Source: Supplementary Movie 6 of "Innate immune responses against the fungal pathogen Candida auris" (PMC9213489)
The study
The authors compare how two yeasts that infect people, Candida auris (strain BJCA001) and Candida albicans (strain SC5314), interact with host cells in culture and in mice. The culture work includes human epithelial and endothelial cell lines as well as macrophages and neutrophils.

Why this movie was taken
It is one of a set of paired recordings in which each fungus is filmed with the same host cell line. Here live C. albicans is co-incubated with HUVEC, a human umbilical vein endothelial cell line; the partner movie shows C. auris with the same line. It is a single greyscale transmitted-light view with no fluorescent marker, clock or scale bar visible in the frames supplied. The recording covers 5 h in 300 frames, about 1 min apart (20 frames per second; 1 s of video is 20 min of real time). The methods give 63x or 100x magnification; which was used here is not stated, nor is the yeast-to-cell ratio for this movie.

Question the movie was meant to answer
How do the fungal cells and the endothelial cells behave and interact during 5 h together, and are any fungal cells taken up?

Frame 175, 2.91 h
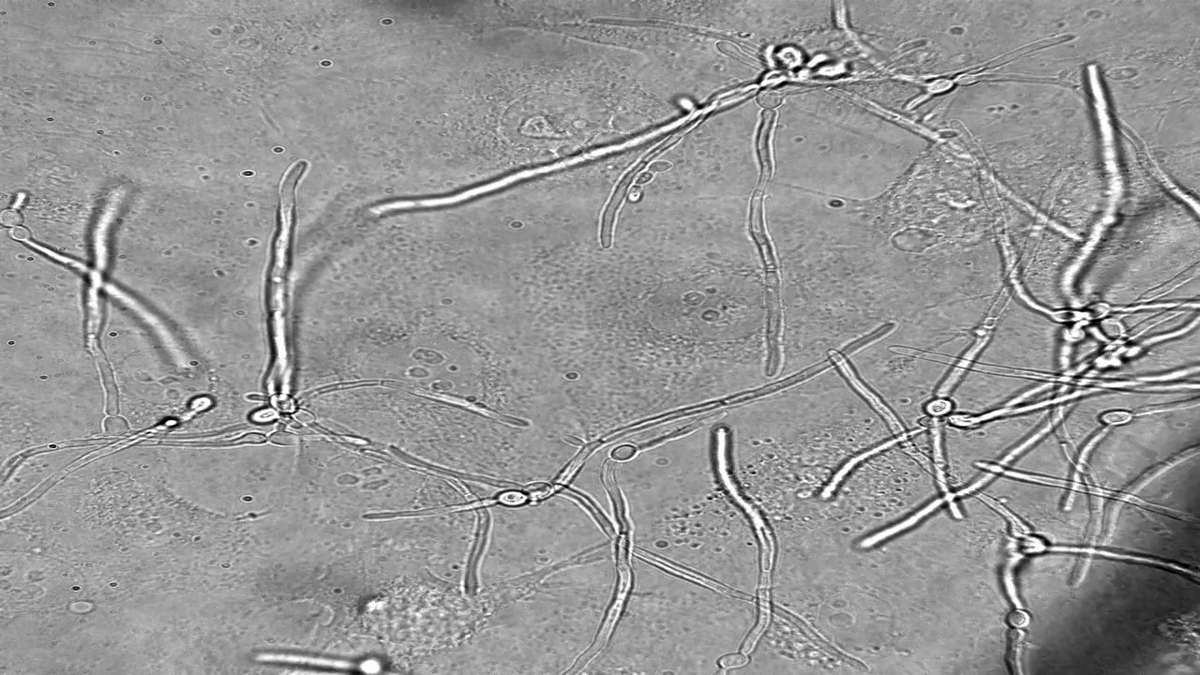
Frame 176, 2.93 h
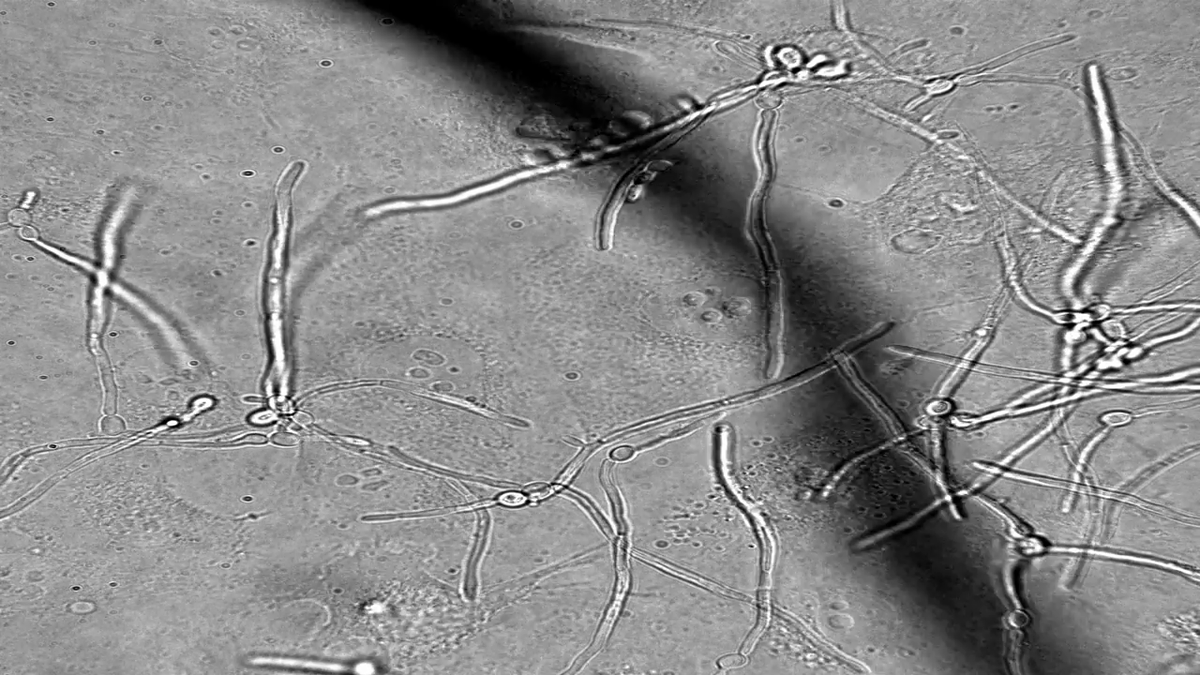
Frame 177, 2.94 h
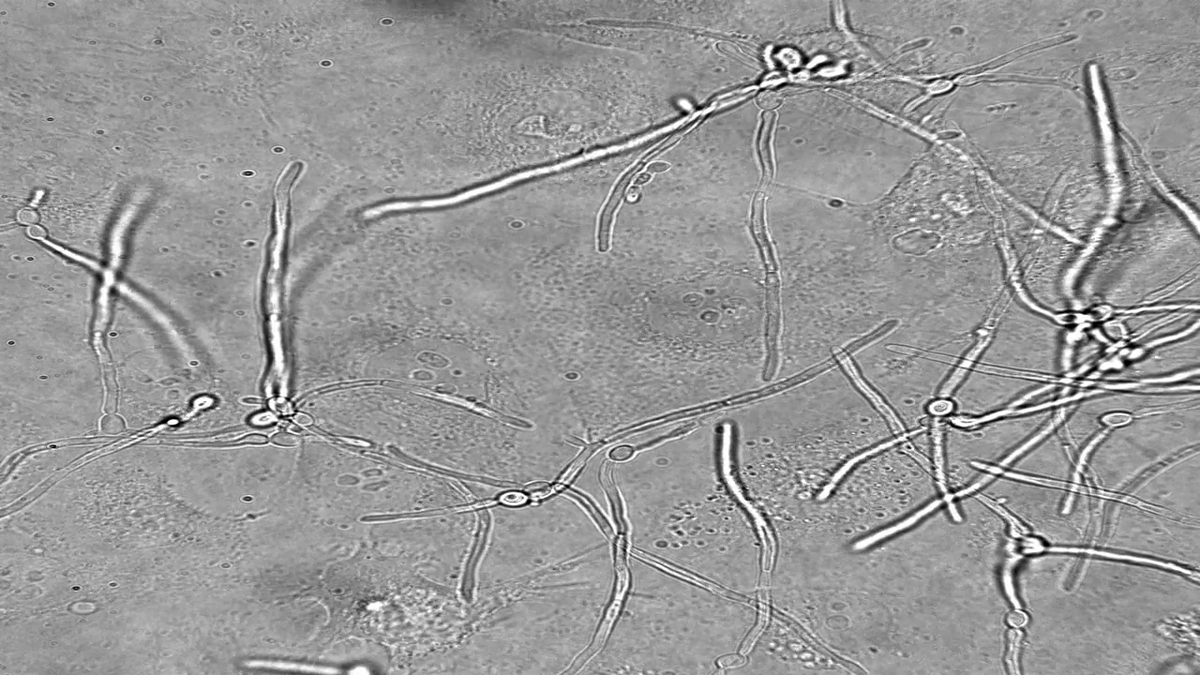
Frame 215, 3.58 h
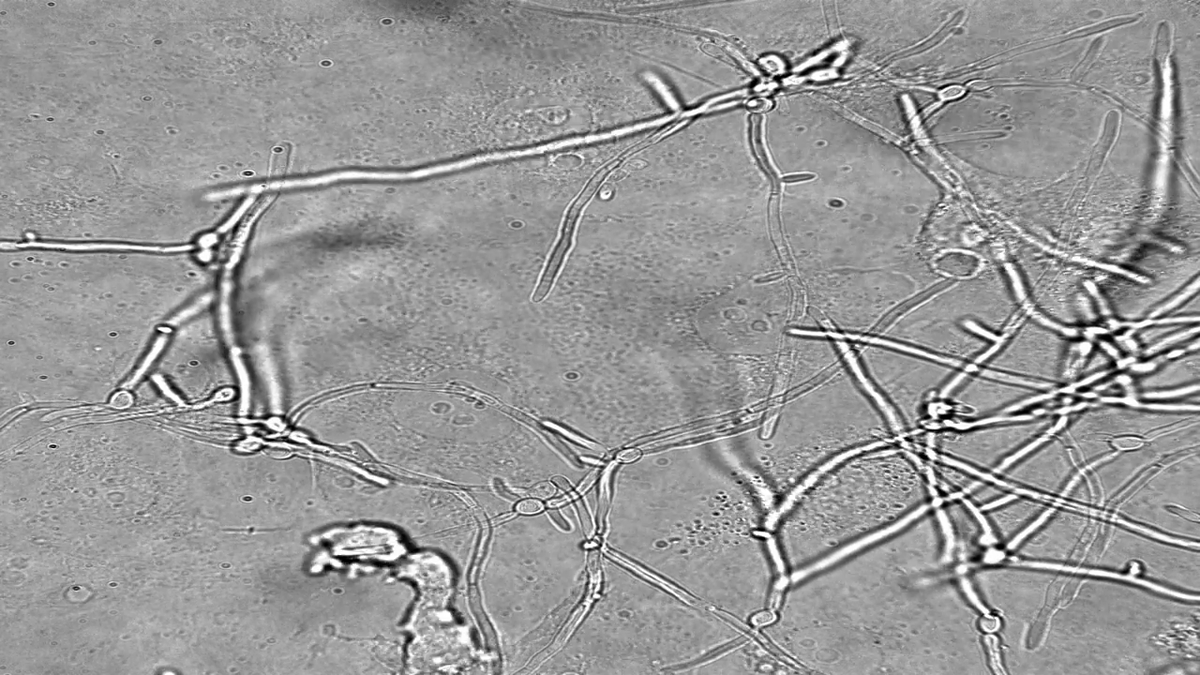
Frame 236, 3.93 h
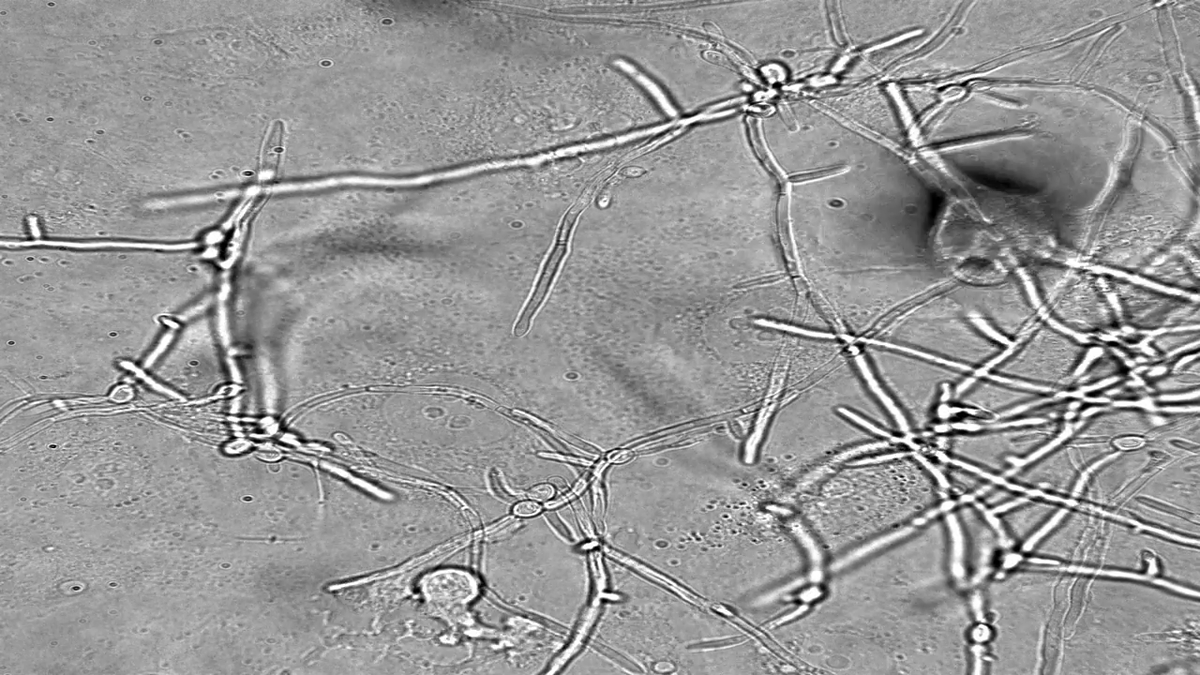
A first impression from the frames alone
The contracting endothelial cell seems mechanically coupled to the hyphal network and gathers hyphae into a bundle. Seen: from about 2.84 h, hyphae from two separate hubs overlap on this cell and cross at a clear angle. As the cell narrows (3.4-5.0 h), they come to lie nearly parallel along its axis and its granular cytoplasm tapers along them toward the upper hub. Its free margin is a smooth concave arc between places where it meets hyphae. A hypha that curved strongly out of the lower-right hub at 3.58-3.93 h is much straighter by 4.4-4.6 h, while that hub lies farther from the upper one. Known: non-muscle cells form concave arcs between adhesion points under actomyosin tension. Inference: the cell has adhered to the hyphae and pulls on them, or is itself stretched by fungal hubs that move apart. The host would then be deforming the fungal network, and the final teardrop would be partly mechanical and not only toxic injury. Growth-driven rearrangement of the hyphae is the main alternative.

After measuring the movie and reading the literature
Shrinking vessel cell hangs on fungal threads
In one blood-vessel cell, the shrinking edge stops at Candida threads that cross it and one thread sags towards the cell; this suggests, without proving, that cell and threads are stuck together, while fungal growth explains much of the lining-up and the fungal clumps move apart, not together.

No test here can show force: there is no myosin inhibitor, cut hypha, adhesion mutant, actin marker or depth, and this is one cell in one film. With that limit, the geometry the first reader described is largely real and the mechanical reading only partly supported.

An endothelial cell in the upper right loses its spread shape over the last two hours while hyphae from two Candida albicans clumps cross it. The picture does not drift. The two hyphae cross at 43 degrees at frame 171 and 22 degrees at frame 210, then lie in a narrow bundle with host cytoplasm along it. The lower hypha straightens mostly before frame 226, earlier than stated. The clumps separate, from 374 to 441 pixels.

Separation speaks against the strongest version: a cell pulling the clumps should bring them closer. The upper clump also moved farther before the retraction than during it. Convergence up to frame 210 comes from the lower hypha turning while its tip grows up-left; the upper one keeps its direction. In the HeLa film near-parallel hyphae form with no retracting cell along them. Growth accounts for much of the alignment.

Two observations favour attachment. The cell margin sweeps in at frames 185-203 and stops at the hypha; when it retracts again at 235-270 the bundle is not dragged along. The cell seems to hang on the hyphae. And the upper hypha sags towards the cell by about 30-50 pixels between frames 171 and 240, then stops, while its clump hardly moves. Host texture seems to travel with it at x=1040.

Several measurements go the other way. The far part of that hypha was moving by frame 150. A control hypha from the same clump stays still at one height but shifts 20-25 pixels at another. Late margin retraction moves no hypha, and final rounding gives no clear recoil.

My reading is that a retracting cell collapses onto hyphae it is attached to, perhaps bending one, while the fungus controls the layout: attachment 0.65, bending 0.4, movement of clumps 0.05. None of 5 other films repeats it; fine strands in the HaCat film are a possible analogue, and the C. auris partner has no hyphae.

In what I read, the source paper uses these films only for uptake. The nearest result opened is actomyosin folding of hyphae inside macrophages (PMC8053999). A shallow bend by an endothelial cell would be a new case of that kind, if a myosin inhibitor abolished it.

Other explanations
1. Growth-driven rearrangement alone moves the hyphae (0.45). For: hubs wandered more before retraction than after; B rotates as its tip elongates; near-parallel hyphae in HeLa Movie 10; distal A moves from frame 150; control hypha also shifts. Against: A sags to the cell side and stops at about frame 240 while its own hub is nearly still.
2. Fungal hubs stretch the cell as they separate (0.2 as a contribution). For: +18% hub distance over 170-290 and a cell drawn out along that axis. Against: the main early change is sideways collapse of the margin. Not separable here.
3. Host contraction pulls the hubs together (0.05). It predicts approach; they separate by about 67 px. A pull weaker than growth cannot be excluded.
4. Injury rounding with passive contact and no force on the fungus (0.25, compatible with 1). For: final rounding. Against: the margin stops and hangs on hyphae. No viability marker.
5. Drift, splice or focus artefact (<0.03 for drift or splice): fixed dust spot. Unseen z-motion could mimic part of the in-plane bending.

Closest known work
NEAREST: PMC8053999 (opened, passages): macrophages bend and fold C. albicans hyphae; latrunculin and blebbistatin reduce it. Same: a host cell deforming a hypha. Differs: phagocyte, internalised hyphae, acute folding, inhibitor-tested. Left as new: only a possible shallow bend by one non-phagocytic endothelial cell, untested.
PMC8755444 (opened, passages): hyphae strain epithelial membranes; candidalysin causes loss of cortical F-actin. Same: mechanical host-hypha interaction. Differs: force of fungus on host.
PMC9246882 (opened, passages): hyphae cross epithelial cells in tunnels. Same: live imaging in non-phagocytic cells. Differs: no bending of hyphae in the passages read.
PMC6478854 (abstract opening only): contracting fibroblasts deform collagen. Same: adherent cell deforming fibres. Differs: not hyphae.

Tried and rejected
- Automatic track of hypha A in the diagonal kymograph jumped onto host texture before frame about 185; the trace and its correlations (A-hub 0.70, A-ring 0.39; 10-frame increments 0.28 and 0.06) are discarded, though they gave no support to A following the cell's ring. Replaced by kymographs read by eye.
- Least-cost traces of A from frame 226 left the hypha; A's chord/arc and later crossing angles are discarded.
- Host pulling the hubs together: not supported, hubs separate.
- Recoil at final rounding as a natural cut test: none clear; not decisive.
- The straightening of B as evidence by itself: rejected, its tip is growing all the time.
- Searches for hyphal bundling and cell traction on fibres gave nothing closer.
- Not done: the same measurement on other rounding HUVECs in this film.

